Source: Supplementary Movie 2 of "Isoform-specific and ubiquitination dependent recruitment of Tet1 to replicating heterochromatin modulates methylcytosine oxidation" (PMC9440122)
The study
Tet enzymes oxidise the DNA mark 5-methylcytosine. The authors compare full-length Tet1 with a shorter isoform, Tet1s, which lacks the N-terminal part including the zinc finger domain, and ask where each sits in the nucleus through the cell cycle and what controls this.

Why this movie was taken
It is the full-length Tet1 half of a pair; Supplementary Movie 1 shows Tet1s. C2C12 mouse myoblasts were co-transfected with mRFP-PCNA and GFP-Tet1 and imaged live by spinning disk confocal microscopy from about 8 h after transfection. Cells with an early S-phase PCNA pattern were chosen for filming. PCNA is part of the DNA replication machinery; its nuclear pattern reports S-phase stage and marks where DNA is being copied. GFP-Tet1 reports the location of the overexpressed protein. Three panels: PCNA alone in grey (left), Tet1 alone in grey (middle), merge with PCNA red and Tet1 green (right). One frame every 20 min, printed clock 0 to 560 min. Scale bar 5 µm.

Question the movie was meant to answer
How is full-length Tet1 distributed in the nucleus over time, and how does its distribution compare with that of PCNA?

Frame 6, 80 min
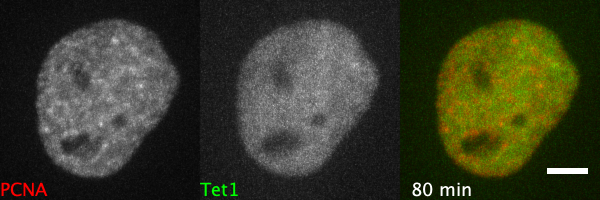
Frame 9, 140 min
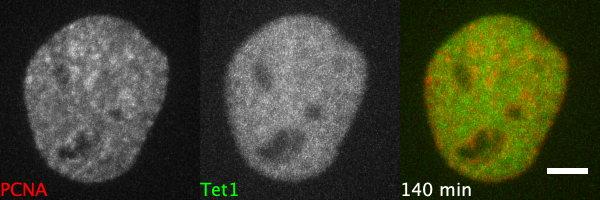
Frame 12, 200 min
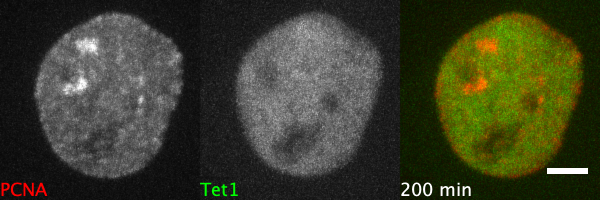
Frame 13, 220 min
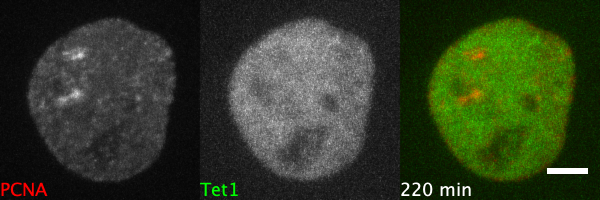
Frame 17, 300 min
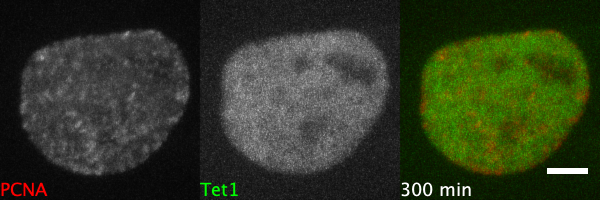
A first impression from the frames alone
Two large chromatin domains replicate as near-synchronous bursts before the chromocenter-type pattern. Seen: two PCNA patches, up to about 3 µm wide, outshine every other site from 160 to 220 min and have collapsed by 240 min. Ring-shaped foci appear only at about 340-400 min. Known: C2C12 cells usually carry two inactive X chromosomes that replicate in mid S phase over about 80 min (PMC11514477). Inference: the number, timing, size and duration fit two inactive X chromosomes. Amplified or rearranged autosomal heterochromatin, or chromocenter clusters, remain possible. The background does not mention this, and the domains give a built-in test of whether Tet1 follows a dense burst of replication.

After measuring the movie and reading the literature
Two chromatin domains replicate in mid-S bursts
Midway through DNA copying, two large patches of chromatin in each of two filmed mouse muscle-cell nuclei gather replication machinery for about an hour or more; they are most likely the two inactive X chromosomes already described in this cell line, although no X marker was imaged here.

The test that would settle identity, an X or satellite marker in these nuclei, cannot be run on these movies. What follows separates what is seen from what is inferred.

Seen: in 2 of 2 filmed C2C12 cells, two large PCNA domains light up in mid S and fade before the compact chromocenter-type foci build up. In the main movie one rises from about 1.0 times the nuclear median at 100 min to 2.5 at 180 and is back to 1.2 at 240; the other, beside the small nucleolus, runs about 20 min later and fades less sharply. Only these two pass a size cut at 180-220 min, and none do at 240-300. In the Tet1s movie two domains do so at 120-200 min. Brightness steps do not affect same-frame ratios.

Inferred: these are two inactive X chromosomes. The same laboratory reports a synchronous inactive-X pattern in all live mid-S C2C12 cells, about 80 min long, with two such chromosomes in about 95% of scored cells (PMC11514477). Against this, compact late foci later appear over parts of the same regions in both cells; X pericentromeres or neighbours could explain that, but a chromocenter cluster or rearranged block is not formally excluded.

The source paper never names the pattern and Fig. 2A skips it. Yet Supplementary Fig. 4F pictures a similar large PCNA patch in a C2C12 cell between early and late S, without comment. So it is partly in the paper.

The domains also give a Tet test, from one cell per isoform. Full-length Tet1 is not enriched (0.86-1.01 of surround), nor at late foci, so that cell holds no positive control. Tet1s at the interior domain is 0.91-1.01 in five frames and lies within the spread of matched positions, whereas interior late foci at 340-480 min have medians 1.24-1.38. Dense PCNA alone therefore did not gather Tet1s in this cell. But the final late foci at 500-520 min include sites without Tet1s, early peripheral foci at 260-300 min lacked it, and time in S is confounded with chromatin type. The data do not show that Tet1s discriminates kinds of heterochromatin, and mechanism is untested. The pattern broadly fits the paper's statement that recruitment is confined to late S.

Overall: real, repeated in both cells, best explained by a known phenomenon in this very line; interest low. X-paint or H3K27me3 with Tet1s in many mid-S cells would settle identity and the Tet1s question.

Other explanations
1. Chromocenter cluster, about 6%. Seen for: compact late foci later overlie parts of the same regions in both cells. Against: bursts end about 100 min before compact foci build up, have different shape, and in the Tet1s cell lack the Tet1s signal of most late foci. The Tet1s argument is weak, since Tet1s is absent from some late foci too. MaSat co-imaging untested.
2. Other amplified or rearranged mid-S heterochromatin, about 5%. Against: two domains in both cells and the published Xi match. FISH untested.
3. Focus, display or aggregation artefact, about 1%. Against: ratios to the same frame's median, no matching Tet1 patch, gradual growth and decay, repeat in a second cell; also a similar patch in Supplementary Fig. 4F.
4. DNA damage focus, under 1%: repeat timing and size argue against; not stained.

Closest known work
Nearest opened: PMC11514477 (passages), same lab. Same: live mRFP-PCNA in C2C12, 20-min frames, synchronous Xi pattern in all mid-S cells, about 80 min, two Xi in about 95% of scored cells. Differs: it adds MaSat-GFP and H3K27me3; no Tet protein in the passages read. Left as new: only the Tet1s/Tet1 reading at the domains, one cell per isoform.
Casas-Delucchi et al. 2011 Nat Commun (Xi replication dynamics): not found by search, not opened; seen only as a reference.
Abstracts only: PMC10442229, Xi replicates rapidly and uniformly in late S by single-cell sequencing; PMC6484225, Xi relocates inward during replication; PMC3524505, 5hmC on euchromatic bands. None shows live Tet at a replicating Xi.

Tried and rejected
Global PCNA-Tet correlation: rejected, dominated by shared nucleolar exclusion (0.8 in G2 with no foci). Raw intensity over time: rejected, brightness steps. Whole-mask high-PCNA/rest Tet ratio: gives 0.98-1.10 for the main-movie domains and 1.10-1.28 for small early-S sites of the Tet1s cell; rejected because nucleoli and edge lower the reference, but it goes against a flat 'none before late S'.

Measurements against the Tet1s contrast: last late foci at 520 min have Tet1s 0.95-1.01 at PCNA 2.4-3.3, and the two largest at 500 min 0.96-0.98; early peripheral foci at 260-300 min have 0.86-1.04; some small mid-S foci reach 1.08-1.15. In the fixed region, Tet1s is only 1.06 when a late focus gives PCNA 2.17, because the surround also contains bright foci and the region is larger than the focus. My earlier range of 1.13-1.58 for chromocenters was selective and is withdrawn.

Peripheral domain in Movie 1 (0.81-0.86) as evidence of exclusion: rejected; shape- and edge-matched positions give much the same values (percentiles 0-65). Edge-matched null did not work for the largest merged foci at 400-460 min (no valid placement).

